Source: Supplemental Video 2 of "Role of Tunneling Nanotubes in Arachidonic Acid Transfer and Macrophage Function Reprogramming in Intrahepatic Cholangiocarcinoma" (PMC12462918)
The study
The authors co-culture human bile duct cancer cells with macrophages and ask whether, and how, the two cell types exchange material. They are interested in tunneling nanotubes (TNTs), thin actin-based connections between distant cells.

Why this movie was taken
It is part of the basic description of the co-culture, in which the connections between cells were also examined for function. HuCC-T1 tumour cells were stained beforehand with DiO, a green lipophilic dye. Macrophages, derived from THP-1 monocytes, express mCherry (red). Hoechst 33342 marks nuclei (blue). No inhibitor is mentioned for this movie. It is a single-panel live confocal time-lapse at 37 °C. The printed clock (h:min:s) runs from 0:11:02 to 0:17:25, about 6.4 min over 172 frames, some of them repeats. What clock zero means is not stated, and no scale bar is visible in the frames seen.

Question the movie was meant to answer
Where is the DiO label in the tumour cells, the macrophages and any thin connections between them, and does its distribution change over time?

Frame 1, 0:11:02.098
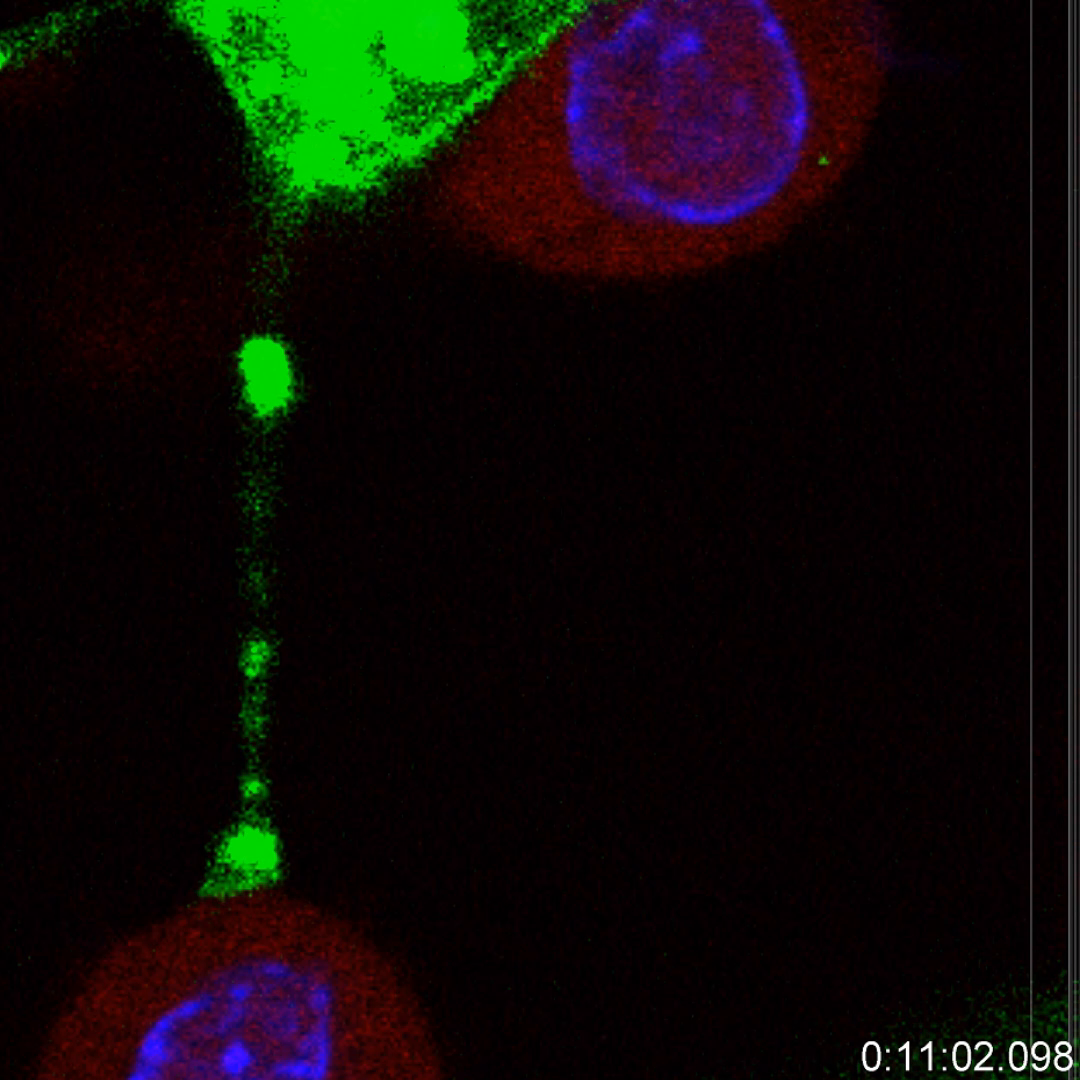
A bile duct tumour cell is joined to a distant macrophage by a thin membrane process, a candidate tunneling nanotube. In other systems, TNTs are actin-supported membrane tubes that can carry vesicles and organelles, often driven by motors; some open into the partner's cytoplasm, while others end at a closed contact (PMC6341166). DiO sits in lipid bilayers, so it reports tumour-derived plasma membrane and, after uptake, internal membranes, but it does not identify the cargo. The movie tests whether this membrane material moves along the process and enters the mCherry-expressing macrophage.

At this moment the tumour cell is loaded with DiO, and its body narrows into the process, which spans nearly three nuclear widths. It is only faintly labelled, probably because little membrane lies there or because it runs partly outside the focal plane. Along it sit one large DiO-rich swelling near the tumour cell, about a third of a nuclear width long, two small ones farther along and a bright, widened foot against the macrophage. In neuronal TNTs, vesicles and organelles bulge the tube (PMC6341166), but a swelling this large would need several of them or a local fold of membrane. DiO stops at the macrophage's edge, with none evident in its visible cytoplasm, and mCherry is not evident in the process. A second macrophage, touching the tumour cell body, holds one tiny DiO speck of unknown origin. Actin is unlabelled, and one frame cannot show movement or whether the tip is open.

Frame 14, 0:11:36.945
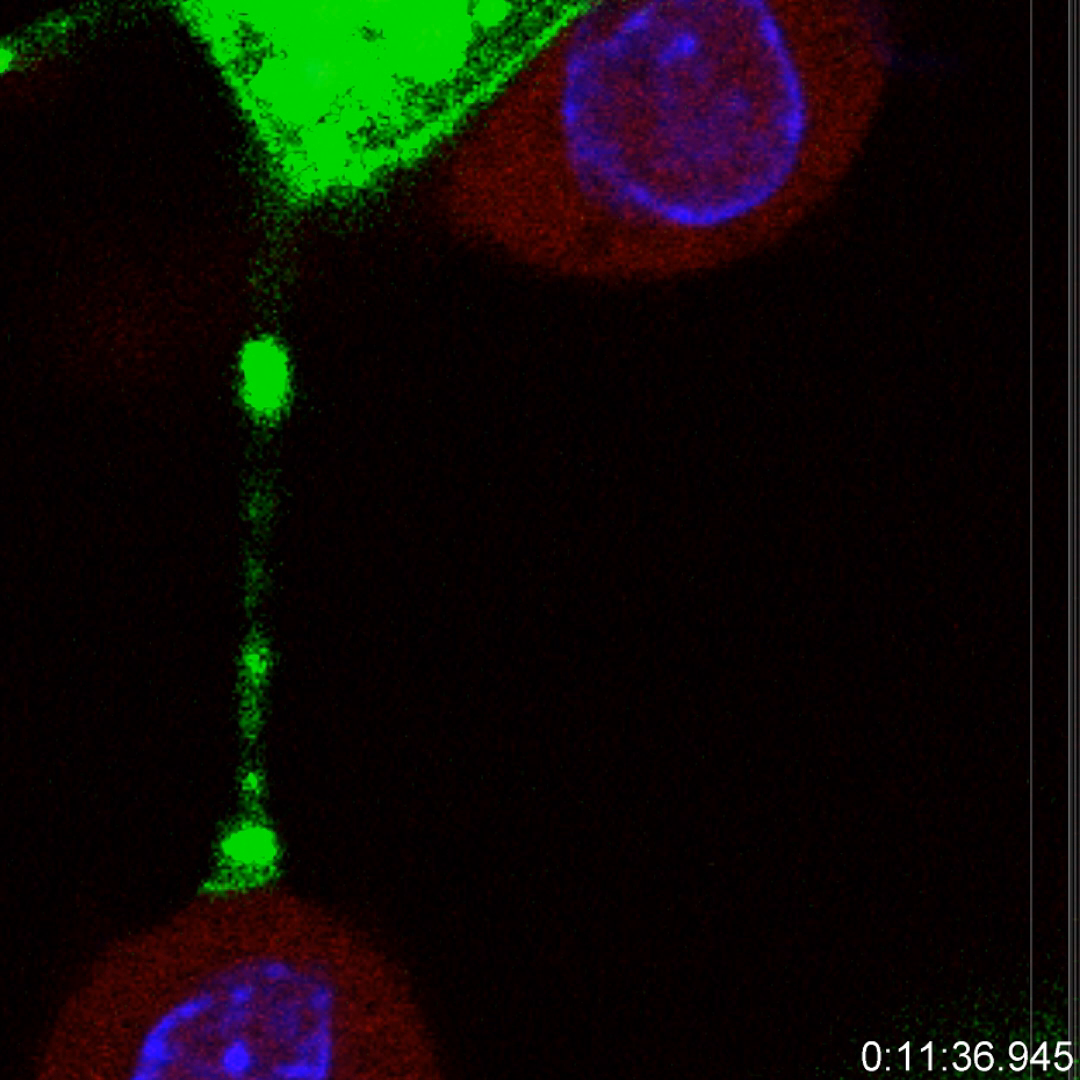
The connection holds steady, and its membrane swellings are not being carried quickly toward the macrophage. Over about 35 s the large DiO-rich swelling stays in place, and the two small ones shift by less than their own width, in opposite directions, which looks more like jitter than directed transport. That excludes a sustained run at the 0.3 to 1 µm/s reported for mitochondria in neurons, but not slower transport: mitochondria in nanotubes between heart cells averaged only about 0.02 µm/s (PMC5833423), a shift that would barely show in this time. The swellings may be stalled, tethered or too bulky for the narrow tube, or moving too slowly to see yet.

The foot's DiO-rich core looks slightly rounder, but DiO still ends at the macrophage's edge, so there is no visible transfer. Inside the tumour cell, DiO-rich membranes have rearranged, perhaps through ordinary vesicle traffic or a small focus change. The speck in the adjacent macrophage is gone, perhaps because a mobile vesicle left the focal plane.

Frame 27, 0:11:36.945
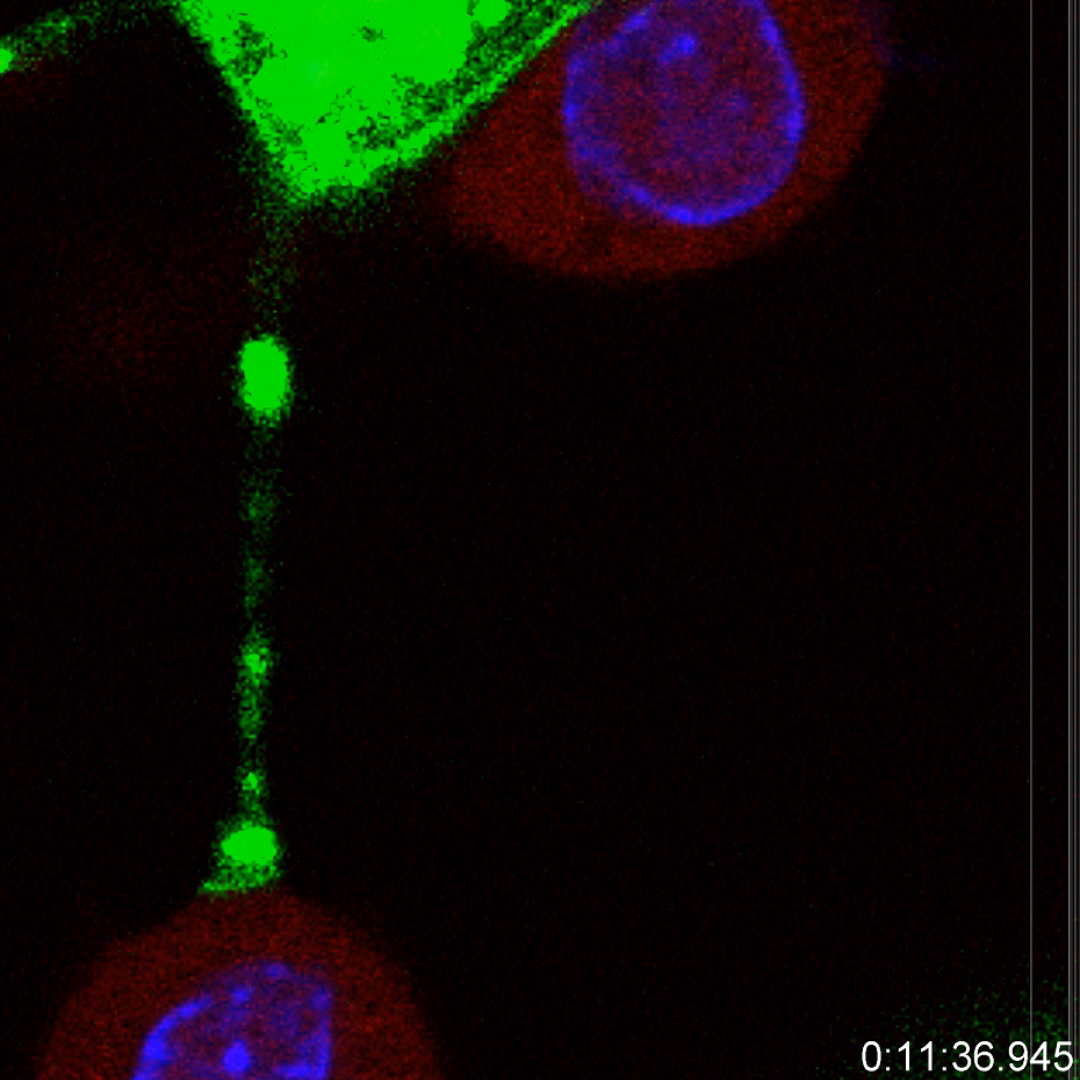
No biological time passes here: the clock still reads 0:11:36.945, and the tumour cell, its process and both macrophages are the same recorded moment shown again. The unchanged swellings and the DiO boundary at the macrophage's edge therefore add no evidence that the membrane cargo is stalled or that the contact is closed. That reading still rests on just the two time points about 35 s apart, and the next new time point will have to test it.

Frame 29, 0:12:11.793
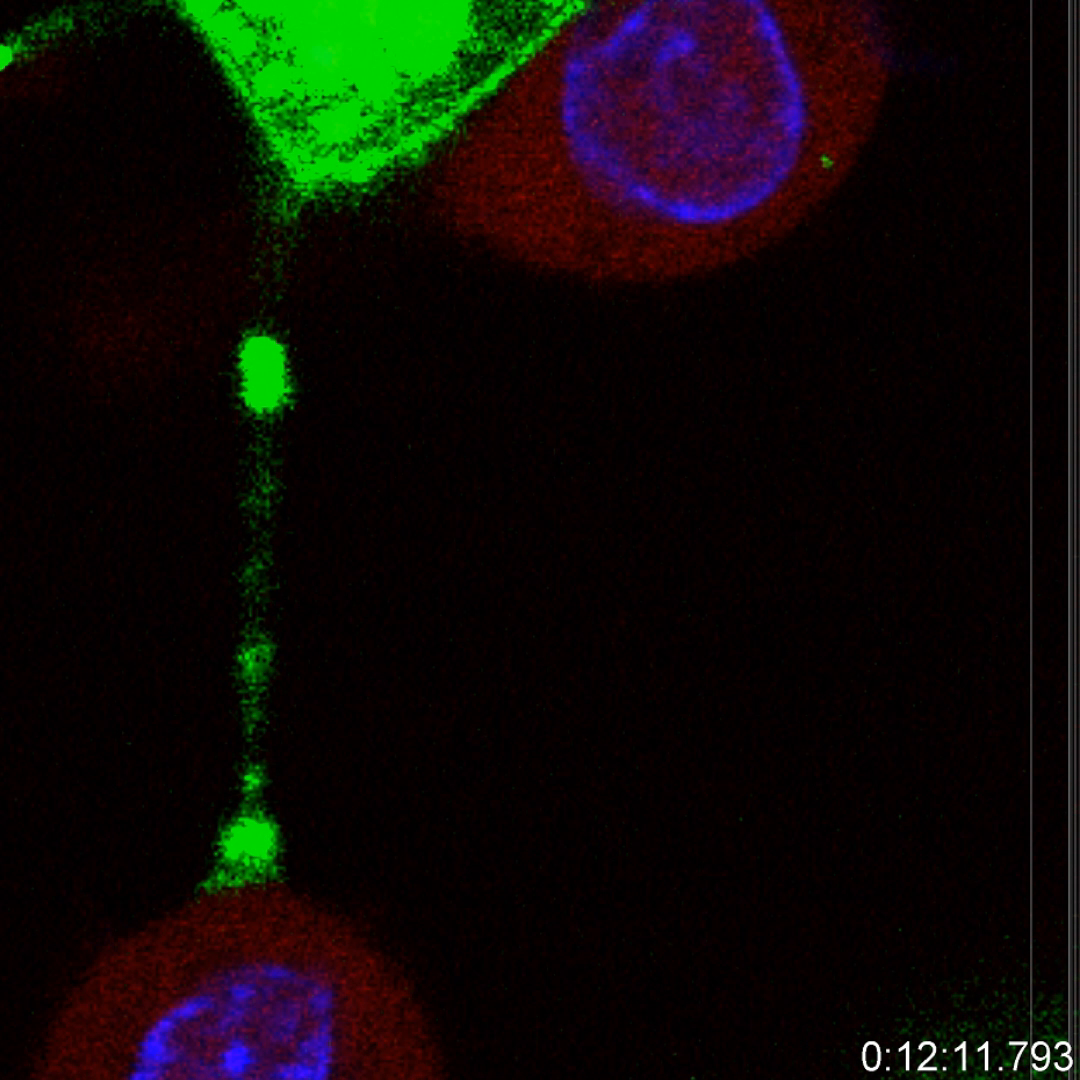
The connection is still not delivering membrane to the distant macrophage. Over a further 35 s, the large DiO-rich swelling and the two small ones keep their places and order, shifting only slightly and, if anything, toward the tumour cell. This third distinct time point strengthens the view that they are stalled or tethered, though short out-and-back runs between images would be missed.

The foot stays attached while its DiO-rich core shifts slightly toward the tumour cell, and the macrophage's edge beneath it bulges a little the same way. Membrane is probably relaxing or being pulled locally at the contact, but a small focus change could look the same. DiO still ends at the macrophage's edge.

Inside the tumour cell, DiO-rich membranes near the base of the process have thinned into a patchier network, consistent with vesicle traffic or a small change of focus. A tiny DiO speck is again visible in the adjacent macrophage, on the side away from the tumour cell. It lies almost exactly where the first one did, so a compartment that briefly left the focal plane is likelier than a newly arrived one; how its DiO got there is unknown.

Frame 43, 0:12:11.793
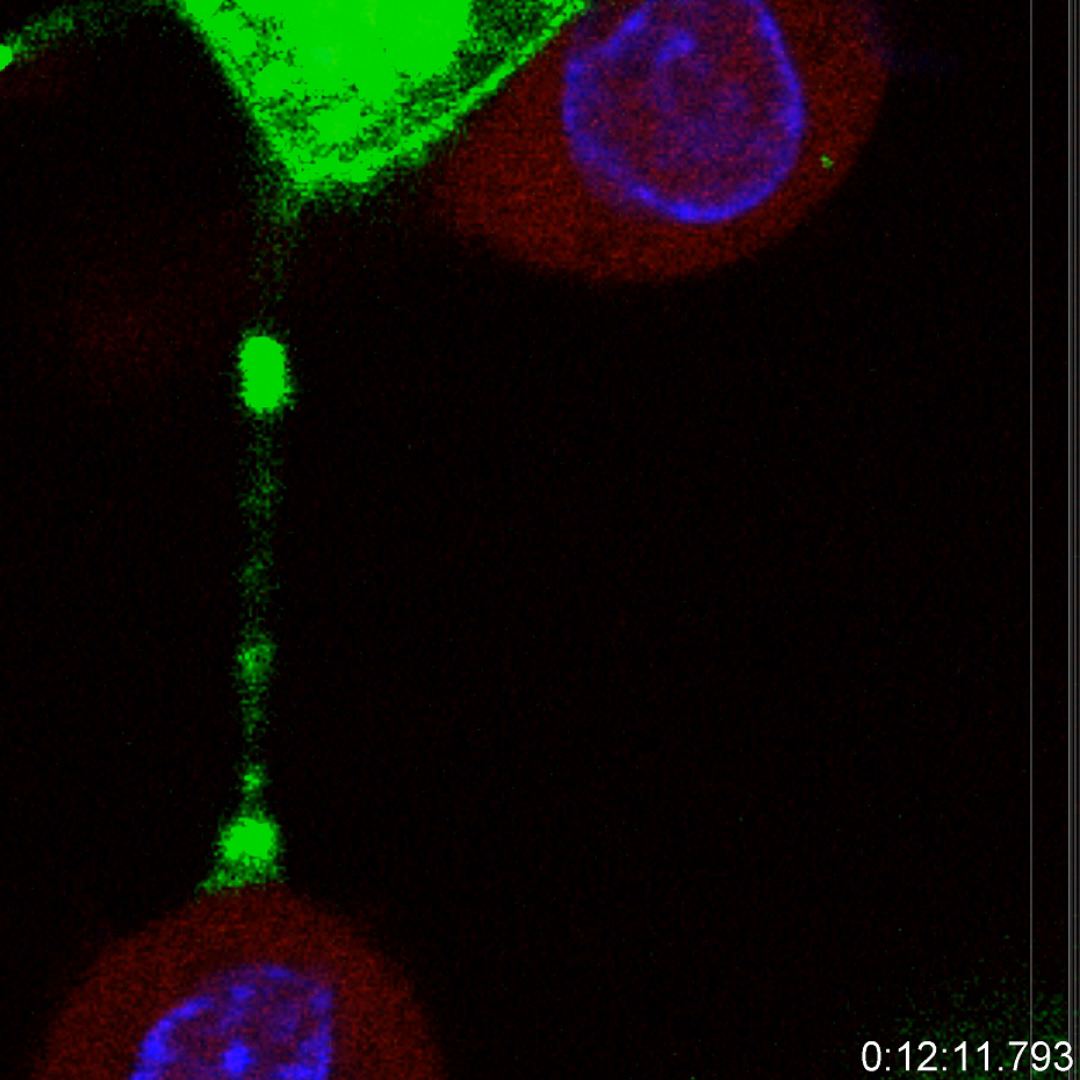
The cells have not advanced in time: the clock still reads 0:12:11.793, and the tumour cell, its process and both macrophages are the same recorded moment shown again. The unmoved swellings, the DiO boundary at the distant macrophage's edge and the persisting speck in the adjacent macrophage therefore add no evidence of stalling, a closed contact or a stable vesicle.

The case for stalled membrane cargo still rests on three distinct time points spanning about 70 s. With new images only about every 35 s so far, the movie can reveal slow net delivery along the process, but a fast vesicle could cross unseen between images.

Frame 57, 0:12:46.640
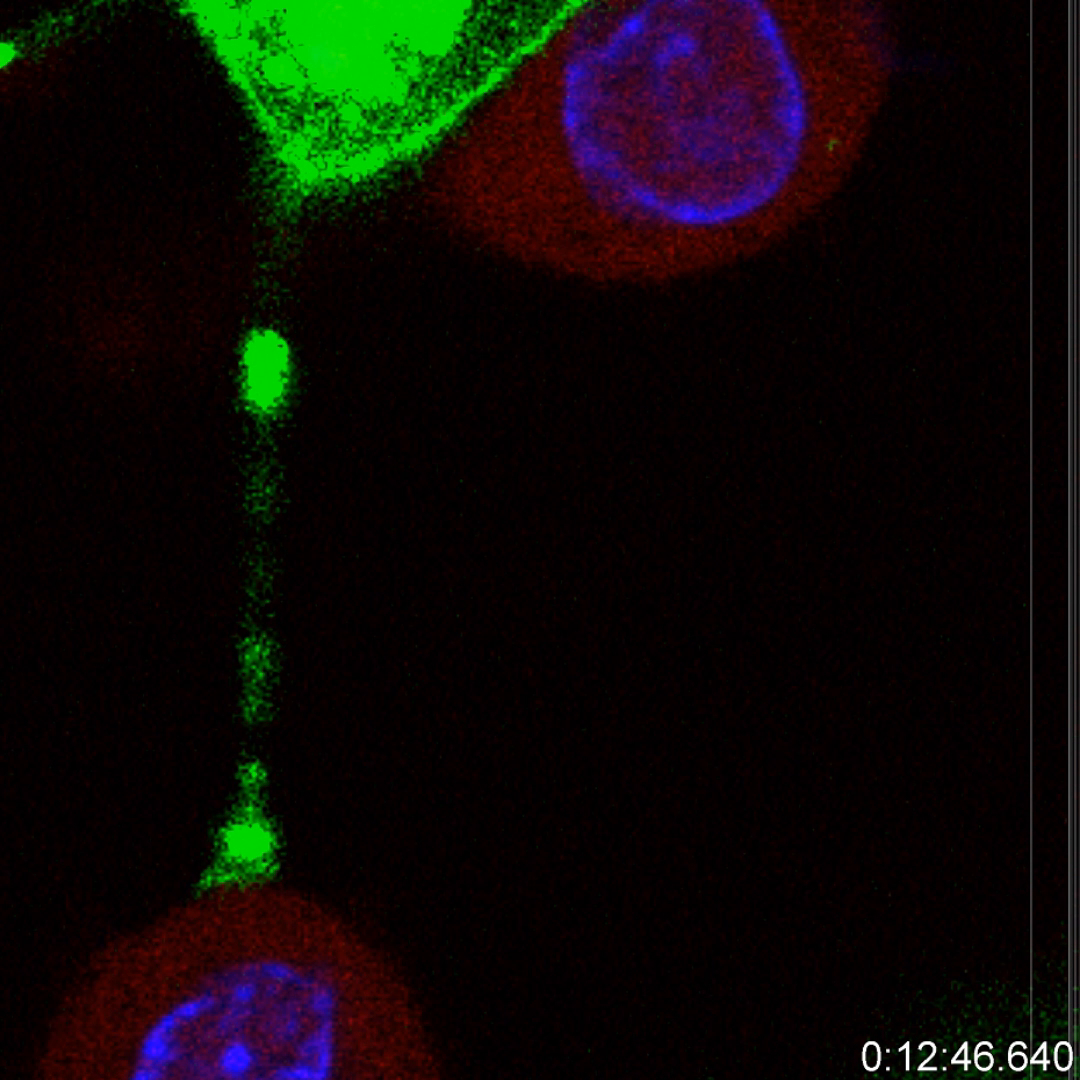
The connection is redistributing a little membrane along its length but still delivers none visibly to the distant macrophage. At this fourth distinct time point, about 105 s in, the large DiO-rich swelling is still in place, which supports tethering or jamming over a short run of active transport.

The two small swellings are less stable. The one farther from the macrophage has blurred into a longer, fainter stretch, while the one nearer the foot has lengthened, with a DiO-poor gap between them. Lipid or small vesicles may be spreading locally within the tube, although a slight tilt out of focus would look similar. The gap need not be a break, because thin membrane can fall below detection. The foot stays attached, its core slightly smaller, and DiO still ends at the macrophage's edge.

In the adjacent macrophage, the DiO speck is fainter and slightly displaced, consistent with a small mobile endosome if it is the same object.

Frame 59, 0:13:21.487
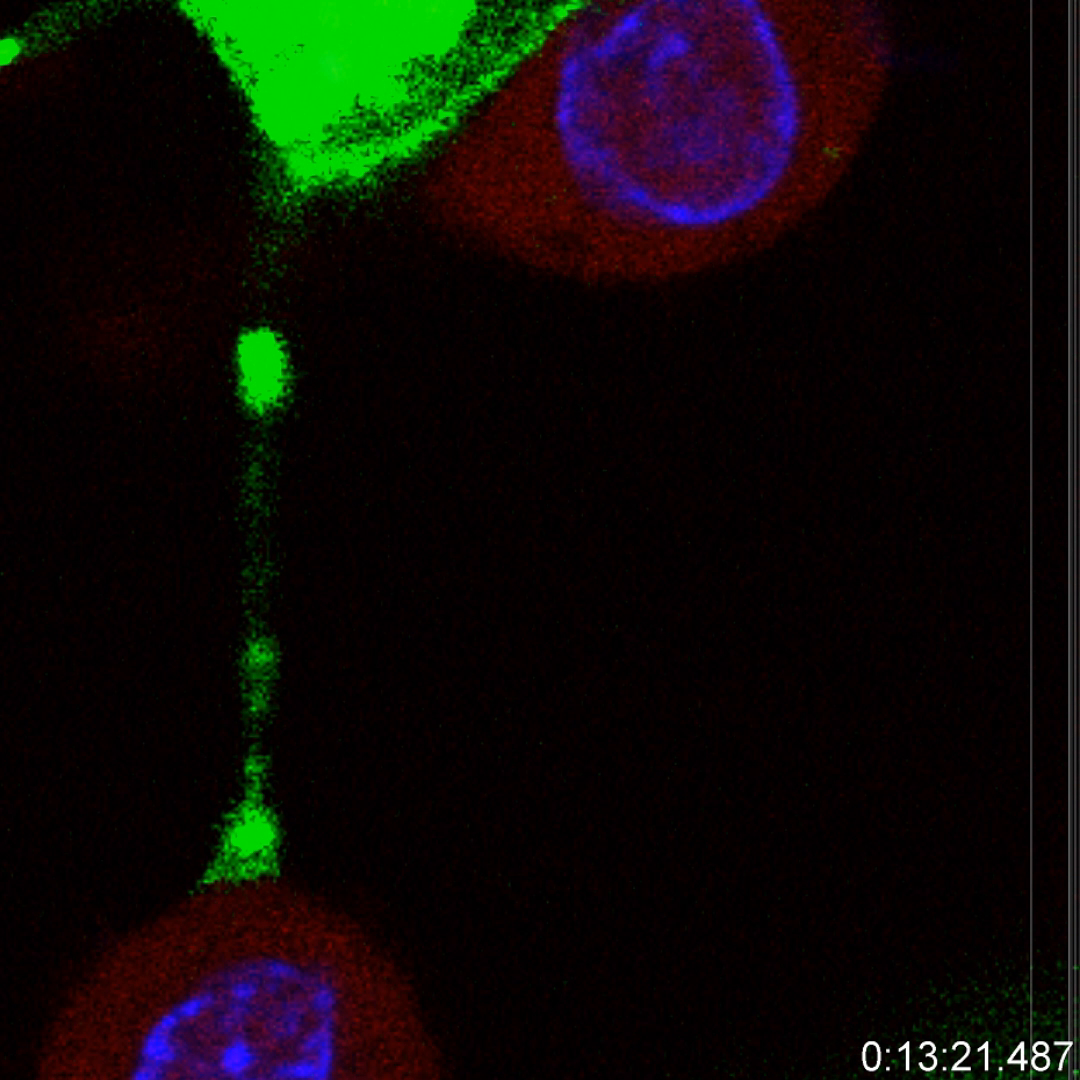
The process is still a continuous membrane link, with no net delivery into the distant macrophage. The DiO-poor gap beside the foot now carries faint signal again, supporting the view that it was thin or out-of-focus membrane, not a break. The small swelling farther from the macrophage has regained a compact bright spot with a fainter tail. Its apparent spreading was thus at least partly reversible, as expected from lipid or small vesicles shifting back and forth, or from the tube wavering through the focal plane. The large swelling has made no progress toward the macrophage in about 140 s, so it is probably tethered or jammed, and DiO still ends at the macrophage's edge.

The tumour cell's DiO-rich membranes again densely fill the region above the base of the process. This reversal suggests that a focus shift or saturation could explain much of the patchiness. The adjacent macrophage's speck stays nearly in place, suggesting a slow or tethered compartment, and a second, barely detectable spot beside its nucleus may be only noise.

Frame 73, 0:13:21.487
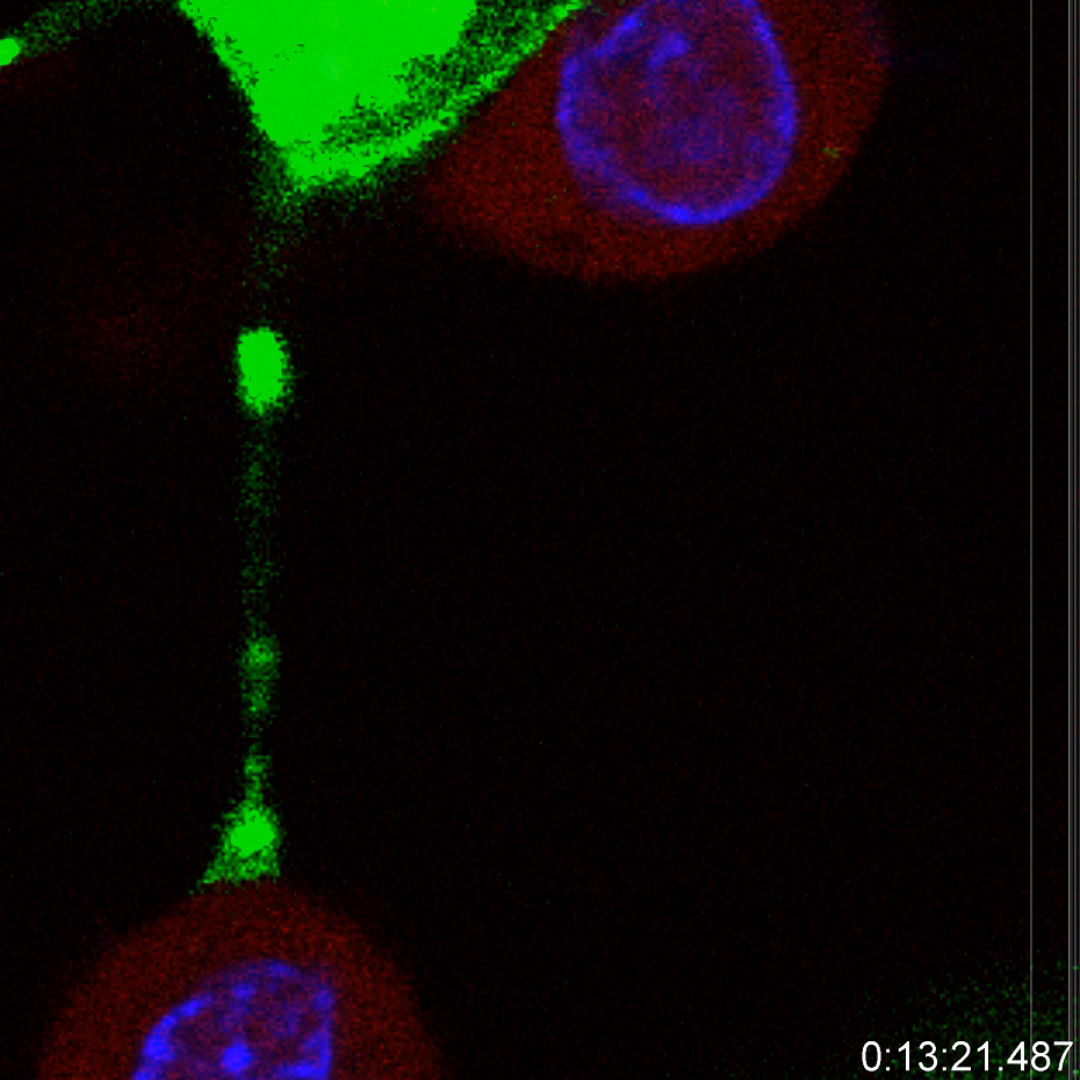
The cells have not moved forward in time: the clock still reads 0:13:21.487, and the tumour cell, its process and both macrophages are the same recorded moment shown again. The unmoved large swelling, the faint signal bridging the former gap beside the foot, the DiO boundary at the distant macrophage's edge and the speck in the adjacent macrophage therefore add no evidence of tethering, continuity, a closed contact or a stable endosome.

The case still rests on five distinct time points spanning about 140 s. They show a persistent link whose small swellings change shape reversibly, with no visible DiO build-up in the distant macrophage. Slow transfer, or uptake too dim to detect or outside this optical plane, remains possible.

